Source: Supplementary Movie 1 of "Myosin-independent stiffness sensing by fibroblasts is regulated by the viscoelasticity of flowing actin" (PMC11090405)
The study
The authors plate NIH 3T3 mouse fibroblasts on fibronectin-coated silicone gels of five stiffnesses, measure the traction the cells exert and the flow of their F-actin, with and without inhibitors of myosin-II and actin assembly, and compare the data with molecular clutch models.

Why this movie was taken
It is cited for the actin flow measurements in untreated wild-type cells; the file's caption gives no details. Five panels, left to right, show different single cells on 0.6, 1.3, 2.6, 6 and 12.7 kPa gels (labelled). Grey is SNAP-tagged actin, sparsely labelled with SiR-647 so that it appears as speckles, imaged by spinning-disk confocal about 1 h after plating. Overlaid coloured vectors are flow computed by speckle-tracking software; the colour bar runs from 0 (blue) to 2 µm/min (dark red). According to the methods, one frame every 6 s for 3 min; no clock is printed. Scale bar length is not printed (10 µm in the related figure).

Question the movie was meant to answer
How fast does F-actin flow, and where in the cell, on gels of each stiffness?

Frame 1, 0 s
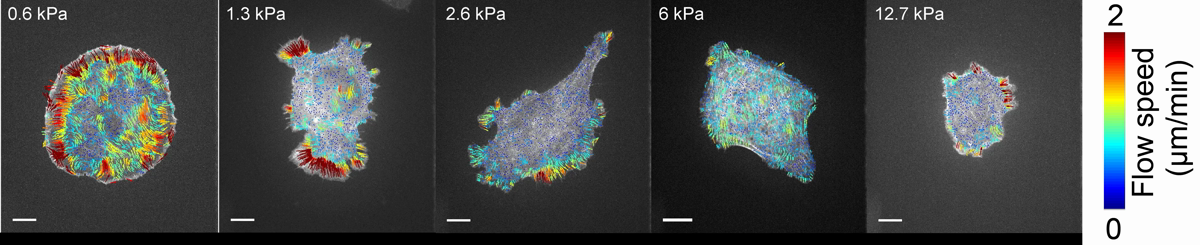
Each fibroblast pulls on its gel through a moving actin network. In fibroblasts generally, actin assembles at the edge and pushes back against the membrane while myosin-II pulls from behind, so the network flows rearward. Integrins bound to fibronectin, linked to actin by adaptors such as talin, act as clutches: when engaged, they slow the flow and pass force to the gel. Stiffness sets how fast load builds on those bonds, so the experiment asks how flow varies with it.

About an hour after plating, the 0.6 kPa cell is spread almost evenly, without a clear front. Its actin moves at about 1.5 µm/min in a broken peripheral band, often at the 2 µm/min ceiling, so true peaks may be higher. Vectors there run radially, consistent with retrograde flow. Speed falls to a median near 0.65 µm/min beyond 10 µm from the edge, where almost still regions lie beside patches above 1 µm/min. The 1.3 kPa cell confines fast flow mainly to two opposite protrusions. The 2.6 kPa cell is elongated, with faster flow in patches of its margin around a nearly still body. The 6 kPa cell differs in kind: its actin moves at about 0.6 µm/min from edge to centre, with hardly any fast margin. The small 12.7 kPa cell again has fast edge patches around a slow body, so these single cells show no simple slowing with stiffness.

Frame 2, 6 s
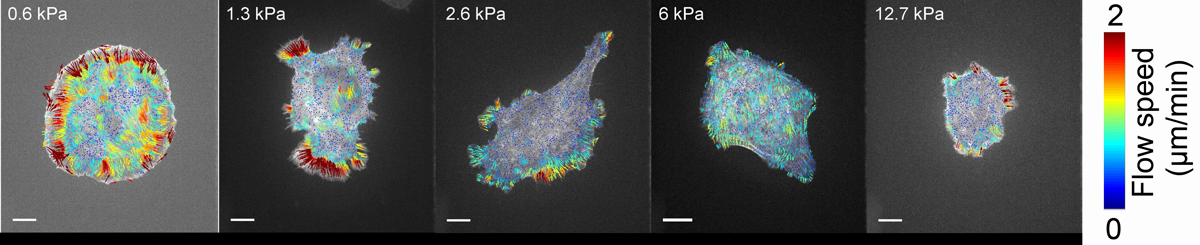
Over these 6 s none of the fibroblasts visibly reorganised its actin or moved its edge, as expected from the speeds involved: even actin at the 2 µm/min ceiling travels only about 0.2 µm in this time. A nearly stationary edge beside fast inward flow suggests that, in the 0.6 kPa cell, assembly at the membrane is roughly balanced by retrograde flow, so new polymer feeds the treadmill and adds little protrusion.

The actin pictures are two separate exposures, yet the flow maps are essentially identical to those at 0 s in all five cells, probably because the tracking averages over several frames. They are therefore not independent evidence that the flow is steady. The 0.6 kPa panel brightens equally outside the cell, so this is not actin accumulating.

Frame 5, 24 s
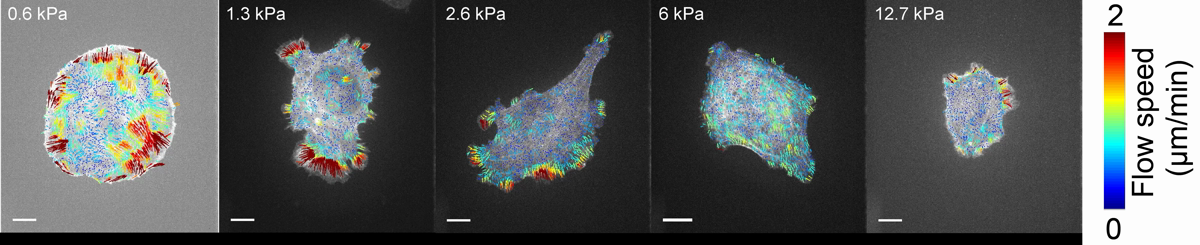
Actin in the 0.6 kPa fibroblast does not flow as one steady ring: neighbouring sectors of its network change speed independently over tens of seconds. Its mid-flank on one side drops from near the ceiling to roughly 1 µm/min, the adjoining sector stays fast, and a broad patch well inside the opposite margin climbs to the ceiling. The outline hardly moves, so these changes in retrograde flow are not matched by visible protrusion or retraction. Groups of clutches letting go and re-engaging could do this, as could local shifts in assembly or myosin pull; without adhesion or traction signals these cannot be separated. Each flow map averages several frames and the picture at 18 s repeats the one at 12 s, so the changes cannot be dated more closely than the whole interval.

The 1.3 kPa cell keeps its two fast protrusions, but the edge of the larger one has begun to draw back, by about 1 µm along one side. Where an edge retreats while actin flows inward at 2 µm/min or more, polymer is being added more slowly than it is carried away. The 2.6 kPa cell gains fast edge patches at its blunt end and lower margin. The 6 kPa cell stays moderate, and the 12.7 kPa cell loses one edge patch.

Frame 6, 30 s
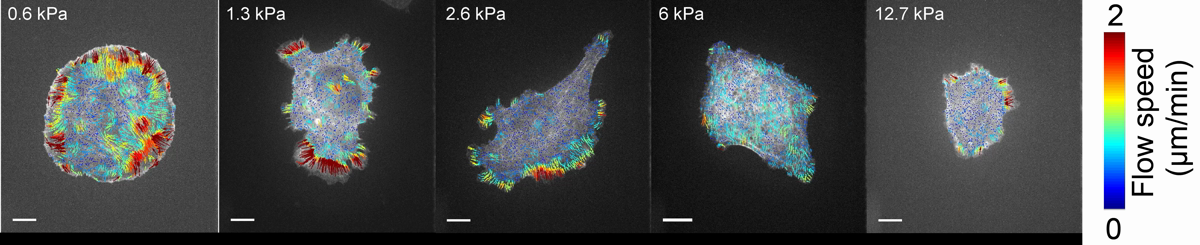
The soft-gel fibroblast still drives a fast but uneven retrograde flow. The slowed mid-flank stays near 1 µm/min with inward-pointing vectors, and the neighbouring sector stays at the ceiling, so this contrast probably reflects local differences in clutch engagement, assembly or myosin pull. The fast inner patch on the opposite side also survives, but smaller, with an arc of moderate flow reaching further into the cell. Successive maps share frames, so this persistence over 6 s is only weak confirmation.

The fast vectors that ran along the lower margin at 24 s have largely gone. Actin is unlikely to have switched so abruptly from sliding along the edge, so those vectors were probably mistracked.

The 1.3 kPa cell keeps both fast protrusions, although the smaller one's ceiling-speed area is now about half its starting extent. In the 2.6 kPa cell the patch at the blunt end slows while the long lower margin keeps flowing, and the 6 kPa cell remains moderate. The soft-gel outline stays put. The larger 1.3 kPa protrusion does not: its edge now lies about 1–2 µm behind its starting position on one side, so there assembly is losing to inward flow.

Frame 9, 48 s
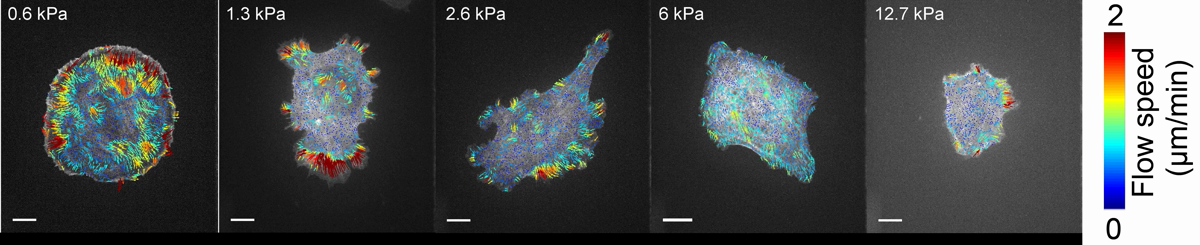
The soft-gel fibroblast is redistributing its fast actin flow around its circumference. In the sector that held the fast inner patch, mean speed falls from about 1.8 to 1.2 µm/min: the inner patch fades first, then the margin breaks into small fast remnants beside actin at about 1 µm/min. The opposite-side upper margin meanwhile stays near the ceiling and has fast flow further in. Clutch re-engagement, weaker assembly or reduced myosin pull could each slow the sector. The quiet edge does not decide between them, because a 1 µm/min imbalance would move it only about 0.3 µm in this time. Isolated fast vectors projecting past the outline are probably mistracked.

In the 1.3 kPa cell the clearest change is at the edge. The larger protrusion keeps its ceiling-speed flow while its margin has drawn back by roughly 1.5 µm since the start, and by about 4 µm at one corner. Actin there must be carried inward faster than assembly replaces it, through either weaker assembly or a stronger inward pull. The smaller upper protrusion slows from the ceiling to roughly 1.5 µm/min, so the two are regulated locally. The 2.6 kPa cell's fastest margin also weakens while its thin tip regains fast flow. The 6 kPa cell stays moderate and the 12.7 kPa cell keeps small fast edge patches.

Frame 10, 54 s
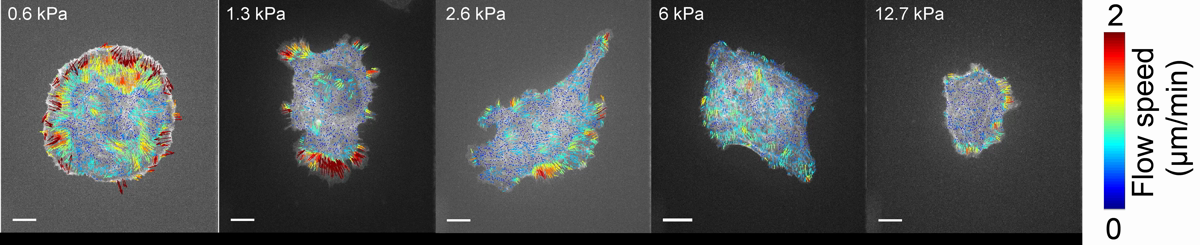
The soft-gel fibroblast keeps its fast retrograde flow at the periphery while local speeds shift along one flank. A cluster that was almost wholly at the ceiling now mixes ceiling-speed flow with roughly 1.2–1.6 µm/min, while inward-flowing actin further up the same flank speeds up towards the ceiling. Inward from the cluster, speed falls to well below 1 µm/min. Actin arriving faster than it leaves must compact, thicken or disassemble; in lamellipodia generally much of it is disassembled, helped by cofilin, and returned to the edge as monomer. The sparse fast vectors on the lower flank, with scattered directions or crossing the outline, are probably mistracked.

The 1.3 kPa cell keeps both fast protrusions, with the larger one's edge still set back from its starting line. The 6 kPa cell stays mostly moderate, and the 12.7 kPa cell's edge patch slows.

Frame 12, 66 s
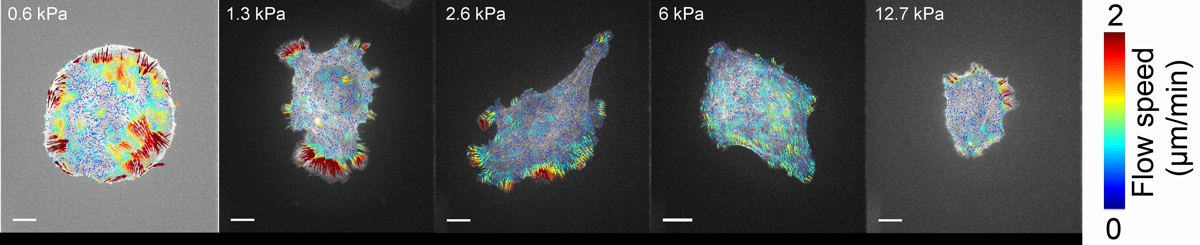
The fibroblasts show new behaviour only up to 60 s here. At 66 s all five cells return to the very speckles and flow vectors of 24 s, so that picture is a repeat and not a later state; cells could not restore every speckle.

From 54 to 60 s the soft-gel cell moves some of its fast flow downward around the periphery: the lower flank speeds up from about 0.7–1.1 to 0.9–1.3 µm/min while part of the upper margin slows. A small island near the ceiling appears well inside, about 19 µm from the edge, surrounded by slow actin; mistracking is as likely as real movement.

The larger 1.3 kPa protrusion weakens: the area moving near the ceiling falls by almost half, from an already retracted edge, while the smaller protrusion regains a little fast flow. Falling flow with no advance implies that assembly is declining there, not merely that clutches are holding the network. The 2.6 kPa cell keeps its fast tip and moderate flow along the stalk, and its right flank speeds up as the lower margin eases, so activity is shifting along its edge. The 12.7 kPa edge regains fast patches, and the 6 kPa cell slows slightly.

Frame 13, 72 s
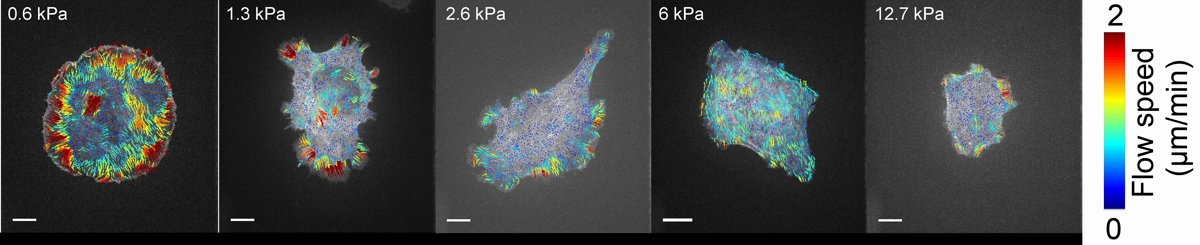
The soft-gel fibroblast now shows the pattern expected of retrograde flow most clearly: an uneven but nearly continuous band of inward-moving actin. Compared with 60 s, the last new picture, the flank's margin rises from about 1.4 to 1.7 µm/min and more of the outer 5 µm exceeds 1 µm/min. Speed then falls through roughly 1 µm/min to about 0.5 at a depth of 10–12 µm, while the outline barely moves. Assembly and myosin pull probably drive this treadmill all round the cell, with clutch drag varying by sector. The inner island first seen at 60 s is now about 46 µm² and at the ceiling, in almost the same place. It is isolated from the margin by slow actin, so mistracking remains possible.

The larger 1.3 kPa protrusion keeps fast flow over a smaller area, and the smaller one regains some. In the 2.6 kPa cell the lower margin slows clearly and the right flank eases slightly, so the whole active edge weakens; local clutch re-engagement or weaker assembly could do this. The 6 kPa cell speeds up modestly throughout, and the 12.7 kPa cell keeps small fast edge patches.

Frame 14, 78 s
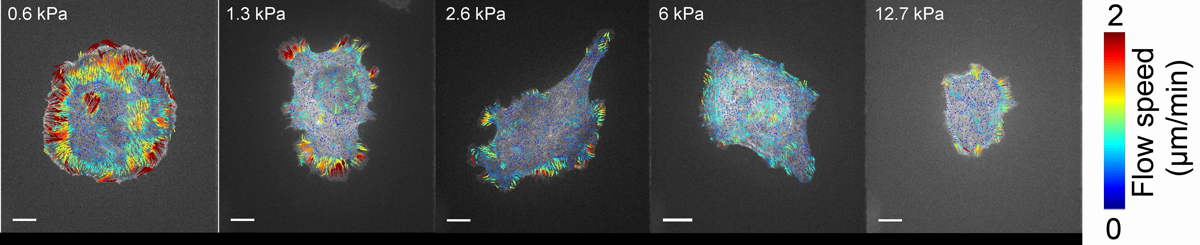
The 2.6 kPa fibroblast confines its actin flow to small protrusions and edge patches, while most of its body is almost still, at about 0.2–0.3 µm/min. In the larger flank protrusion, flow points inward at roughly 1–1.5 µm/min and falls below about 0.5 within a few micrometres. Steady assembly at the membrane probably feeds this flow, while the slower network behind is more firmly clutched or resists deformation. The lower margin continues to weaken, and the thin tip speeds up modestly, though shifts this small may be tracking noise.

The soft-gel cell keeps its peripheral treadmill, and its inner fast island persists at nearly the same size and place. Consecutive maps share most of their frames, so this does not show whether the island is a real moving structure.

The larger 1.3 kPa protrusion slows from mostly ceiling speed to a mixture of about 1.2 µm/min and faster, with its edge now about 2–3 µm behind its starting line along much of its front. The 6 kPa cell returns to about 0.5 µm/min, and the 12.7 kPa cell loses its fastest edge patch.

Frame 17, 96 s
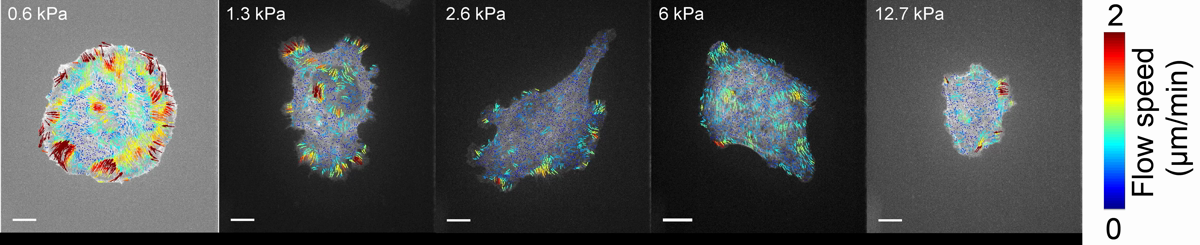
The soft-gel fibroblast concentrates fast actin flow into two compact clusters along one part of its periphery. A sector moving at roughly 0.8–1 µm/min accelerates first at the margin, then up to about 10 µm inward, and reaches the ceiling. Its lower neighbour follows while the adjoining mid-flank weakens. The build-up grows through three successive new pictures, so it is probably real; clutches failing together, each loss loading the remainder, could cause it, as could stronger local myosin pull or assembly. The outline barely moves.

The inner island vanishes by 84 s, then another appears about 5 µm away, too far for actin at these speeds, so one moving structure is unlikely.

The larger 1.3 kPa protrusion reaches its weakest flow so far: the area near the ceiling is about a tenth of its starting extent, and its edge lies roughly 3 µm behind where it began. Slower flow at a withdrawing edge points to failing assembly there more than to clutch engagement alone. An isolated island lasts 12 s inside the same cell.

The 2.6 kPa cell's thin tip nearly stops and its lower margin keeps weakening. The 12.7 kPa edge patch climbs back to the ceiling, so fast flow also occurs on the stiffest gel. The 6 kPa cell gains moderate patches only at 96 s.

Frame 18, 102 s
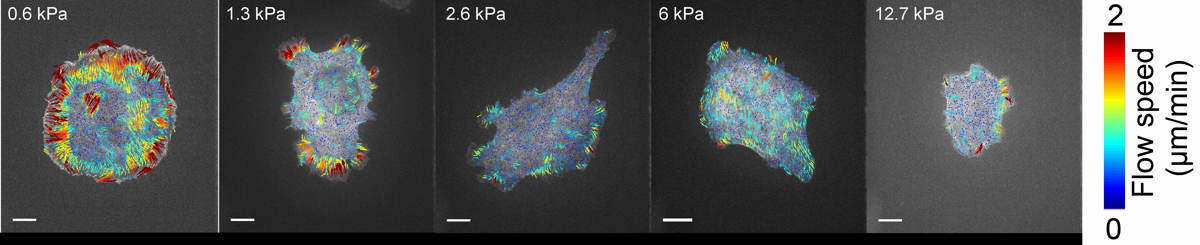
The fibroblasts on the three stiffer gels are the only ones that can be followed here. In the 0.6 and 1.3 kPa cells the picture at 102 s repeats the one at 78 s, speckle for speckle, so their apparent return to the earlier ring, island and protrusion flow is not an event, and nothing is known of them at this moment.

The 2.6 kPa cell's lower margin goes on slowing: the area above 1 µm/min shrinks to about a third of that at 96 s, while its flank stays moderate and its tip nearly still. Weaker assembly or firmer clutches could each explain the quieter edge. The 6 kPa cell's moderate patches spread a little, and its interior is as fast as its margin, about 0.5 µm/min. That differs from the edge-driven pattern of its neighbours and could reflect a network contracting throughout, although a slight shift of the whole image can also mimic slow uniform flow. The 12.7 kPa edge keeps moderate flow at its main protruding side but loses most of its ceiling-speed area, again around a body at about 0.2 µm/min.

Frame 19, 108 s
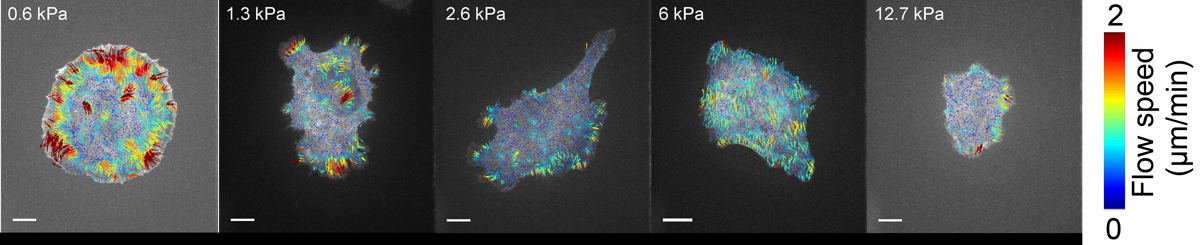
The soft-gel fibroblast's fast retrograde flow shifts around its edge between 96 s, its last new picture, and 108 s. The two lower clusters weaken, with the bottom one falling from about 1.7 to 1.3 µm/min, while the flank just above the first climbs to about 1.9 and the top margin from about 1.3 to 1.7. The stretch of margin between the clusters slows to about 0.75. Clutches re-engaging in one sector and releasing in its neighbour could do this, but many vectors in the flank cluster run obliquely or along the edge, so part of that surge is probably mistracking. The outline barely moves.

Mid-flank speed still falls from about 1.3 to 0.6 µm/min between 7 and 11 µm inside the edge, so the inner limit of fast flow holds its place as speeds within it change. A stronger adhesive or denser network inside could set it.

One inner island persists at the ceiling and a second appears on the other side of the cell. The larger 1.3 kPa protrusion regains some fast flow from its low at 96 s, and an island appears elsewhere in that cell, too far from the earlier one to be the same actin. The 6 kPa cell's moderate flow spreads through its interior. The 2.6 kPa flank speeds up slightly while the 12.7 kPa edge slows.

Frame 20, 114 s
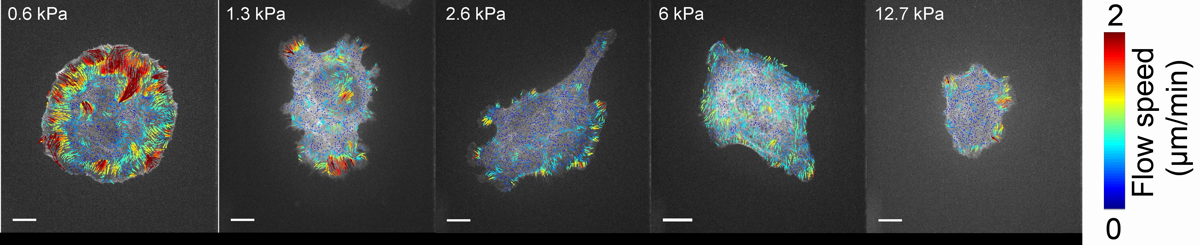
The soft-gel fibroblast again drives inward flow around most of its periphery. The surging lower-flank sector keeps ceiling-speed actin near the margin, but its inner part slows to roughly 0.8–1.3 µm/min and flows more radially. A marginal surge is therefore probably real and its depth at 108 s overread; vectors still running along the edge remain doubtful. The neighbouring margin stays slow, while the lower patch beyond it develops a small fast core.

At the top, ceiling-speed flow now forms a wedge narrowing about 20 µm inward, joining the margin to the island seen there at 108 s. Actin moves only about 0.2 µm in 6 s, so it cannot have travelled there; an already assembled network could be sliding as clutches release, or tracking may be bridging the margin and the nearby patch.

The 1.3 kPa island slows while its larger protrusion keeps ceiling-speed flow over a small area at its withdrawn edge. The 6 kPa cell loses some faster patches, but its typical speed stays near 0.6 µm/min from edge to centre, so its moderate flow has lasted since about 102 s. The 2.6 kPa flank keeps moderate flow, while the 12.7 kPa edge loses its ceiling-speed patches and becomes moderate.

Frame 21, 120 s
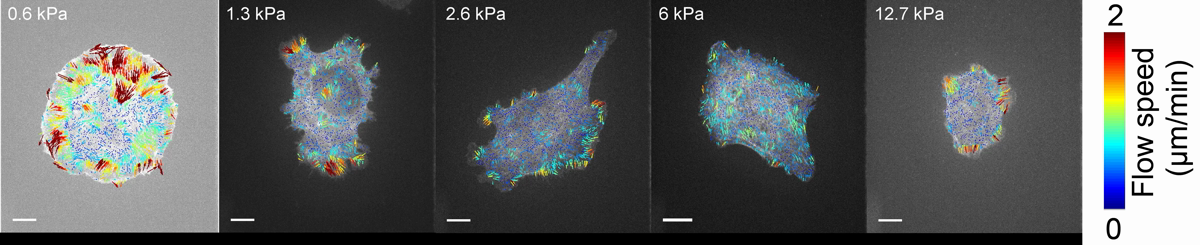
The soft-gel fibroblast keeps its fast actin flow in a peripheral zone whose inner limit holds steady while speeds within it vary. Along the flank, actin moves at about 1 µm/min to the ceiling, then falls to roughly 0.4 µm/min about 10–12 µm inside the edge, at the same depth as at 114 s. Stronger adhesion or a denser, myosin-rich network inside could hold such a border, though neither is visible here. In other spreading fibroblasts the boundary between fast and slow flow lies at focal adhesions (PMC2535565).

The lower-flank surge persists near the margin, and the next lower patch keeps a small ceiling-speed core. The top wedge splits into marginal and inner fast patches separated by slower actin, which weakens the idea of one network sliding as a unit. The other inner island shrinks and slows.

The 1.3 kPa island reappears about 9 µm away, too far for actin to have travelled. That cell's larger protrusion stays fast near its tip, but its edge is now roughly 3 µm behind its starting line. The 6 kPa interior slows and the 2.6 kPa cell changes little. The 12.7 kPa edge regains ceiling-speed patches.

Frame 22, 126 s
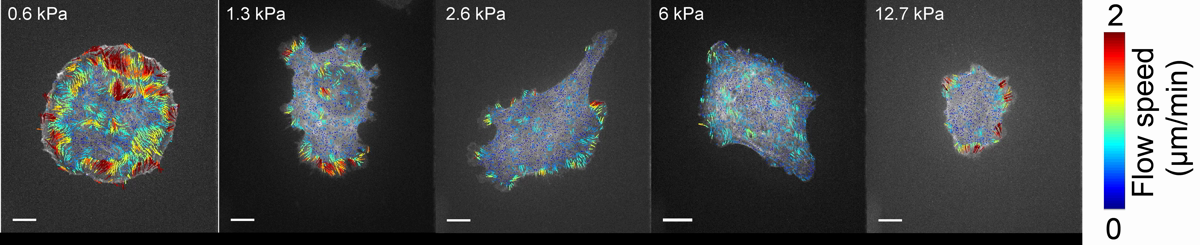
The soft-gel fibroblast keeps its peripheral treadmill, and its lower patch strengthens most: the small ceiling-speed core spreads to roughly 8 µm across. This core lies about 4–9 µm inside the edge, where actin had been flowing at only about 1 µm/min nearer the margin at 120 s. Actin moving faster inside than at the rim suggests local clutch release or myosin pull, more than assembly pushing alone, but rim vectors are now sparse and the outline barely moves. The upper flank meanwhile slows to about 0.7 µm/min.

Along the lower flank, the surge falls partly to about 1–1.5 µm/min, yet flow still drops to about 0.5 µm/min some 10–12 µm inside, strengthening the case for a border. It does not enclose a uniformly still interior: arcs that were faint at 120 s now reach about 1.3 µm/min.

The 12.7 kPa edge keeps its ceiling-speed patches. The smaller 1.3 kPa protrusion slows while the larger stays fast at its tip. The 6 kPa cell slows further, to about 0.4 µm/min at the edge and less inside, and the 2.6 kPa cell changes little.

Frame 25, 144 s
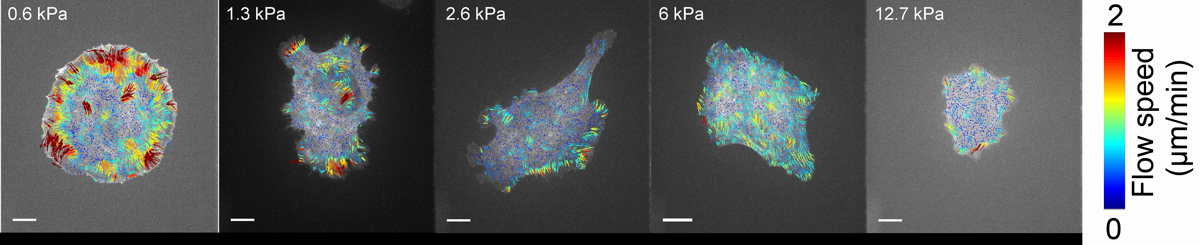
The soft-gel fibroblast gives one new picture in this interval, at 138 s: the image at 132 s repeats 72 s in all five cells, and at 144 s the 0.6 and 1.3 kPa cells repeat 108 s. The apparent settling of the interior by 144 s is therefore not an event.

By 138 s the upper flank, slow at 126 s, has sped up from about 0.7–1.3 to about 1.6 µm/min, and the lower patch stays near 1.6. Faster assembly or stronger myosin pull could do this, as could clutch release, with no clear edge movement. Flow on the flank still falls to about 0.5 µm/min 10–12 µm inside. Two large inner islands now reach the ceiling over about 124 and 74 µm². Their isolation within slow actin makes mistracking likely.

The larger 1.3 kPa protrusion keeps ceiling-speed flow at a retracted edge, with another island inside the cell. The 2.6 kPa cell, new at both 138 and 144 s, revives its lower margin at 138 s, then strengthens its right flank. The 6 kPa cell rises from about 0.4 to 0.65 µm/min at 144 s from edge to centre together. An image shift of about 0.02 µm per frame could produce such a uniform rise, so it need not be flow. The 12.7 kPa edge slows on its main protruding side.

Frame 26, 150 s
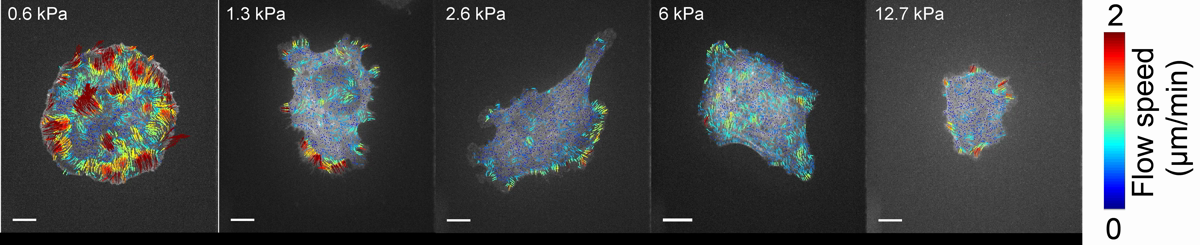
The soft-gel fibroblast slows its actin along the upper flank, from about 1.6 µm/min at 138 s, its last new picture, to about 0.8 at 150 s. The adjoining mid and lower flank stay at roughly 1.6 µm/min, moving almost straight inward. Clutch re-engagement, weaker assembly or less myosin pull could slow one sector like this, and no clear edge movement helps to decide. Lower-flank flow again drops to about 0.5 µm/min 10–12 µm inside the edge, consistent with a border set by adhesion or network structure.

The largest inner island persists at the ceiling but covers somewhat less area than at 138 s, about 94 µm², and the second is much smaller. Fast actin enclosed by nearly still actin would need rapid assembly and disassembly at its two ends, so mistracking remains likely.

In the 1.3 kPa cell the island has gone and the smaller protrusion loses nearly all its fast flow, while the larger keeps ceiling-speed actin at an edge now about 4–5 µm behind its starting line along part of its front. The 2.6 kPa cell moves its activity from the lower margin to the right flank. The 6 kPa cell falls back to about 0.5 µm/min, so its faster phase was brief. The 12.7 kPa edge regains some fast patches.

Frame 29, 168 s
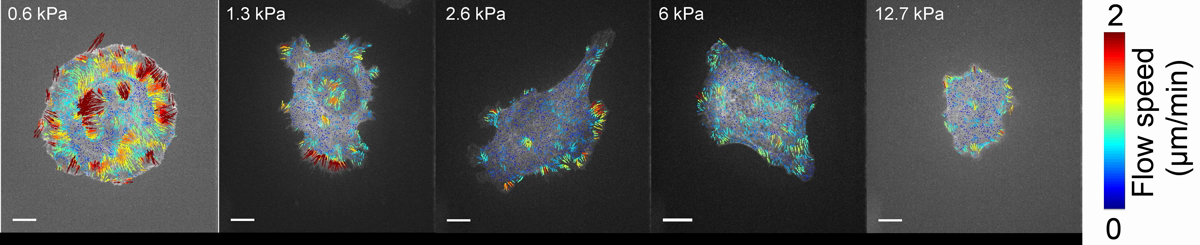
The soft-gel fibroblast keeps its treadmill, while the flank nearest the large inner island loses speed stepwise. Its ceiling-speed cluster first retreats to the margin, leaving roughly 1.2–1.6 µm/min behind it, then becomes patchy at about 0.7–1.5 µm/min. The decline runs through three successive new pictures, so it is probably real; clutch re-engagement, weaker assembly or reduced myosin pull could each cause it. The opposite flank speeds up towards the ceiling, with no clear edge movement on either side. Marginal vectors crossing the outline are probably mistracked.

The inner island stays large, about 125–150 µm². Actin racing beside almost still network would need rapid assembly and disassembly there, so mistracking remains likely.

The 1.3 kPa islands lie over a round, actin-poor region, probably the nucleus, where sparse speckles may track poorly. That cell's larger protrusion stays fast in a narrower band, and its edge has now withdrawn roughly 4–5 µm since the start. It is a retracting protrusion whose actin is still carried inward faster than assembly replaces it. The 2.6 kPa cell now concentrates its activity on the right flank, which keeps its fastest flow in its upper part, while its lower margin is nearly quiet. The 6 kPa cell slows slightly, and the 12.7 kPa edge mostly slows.

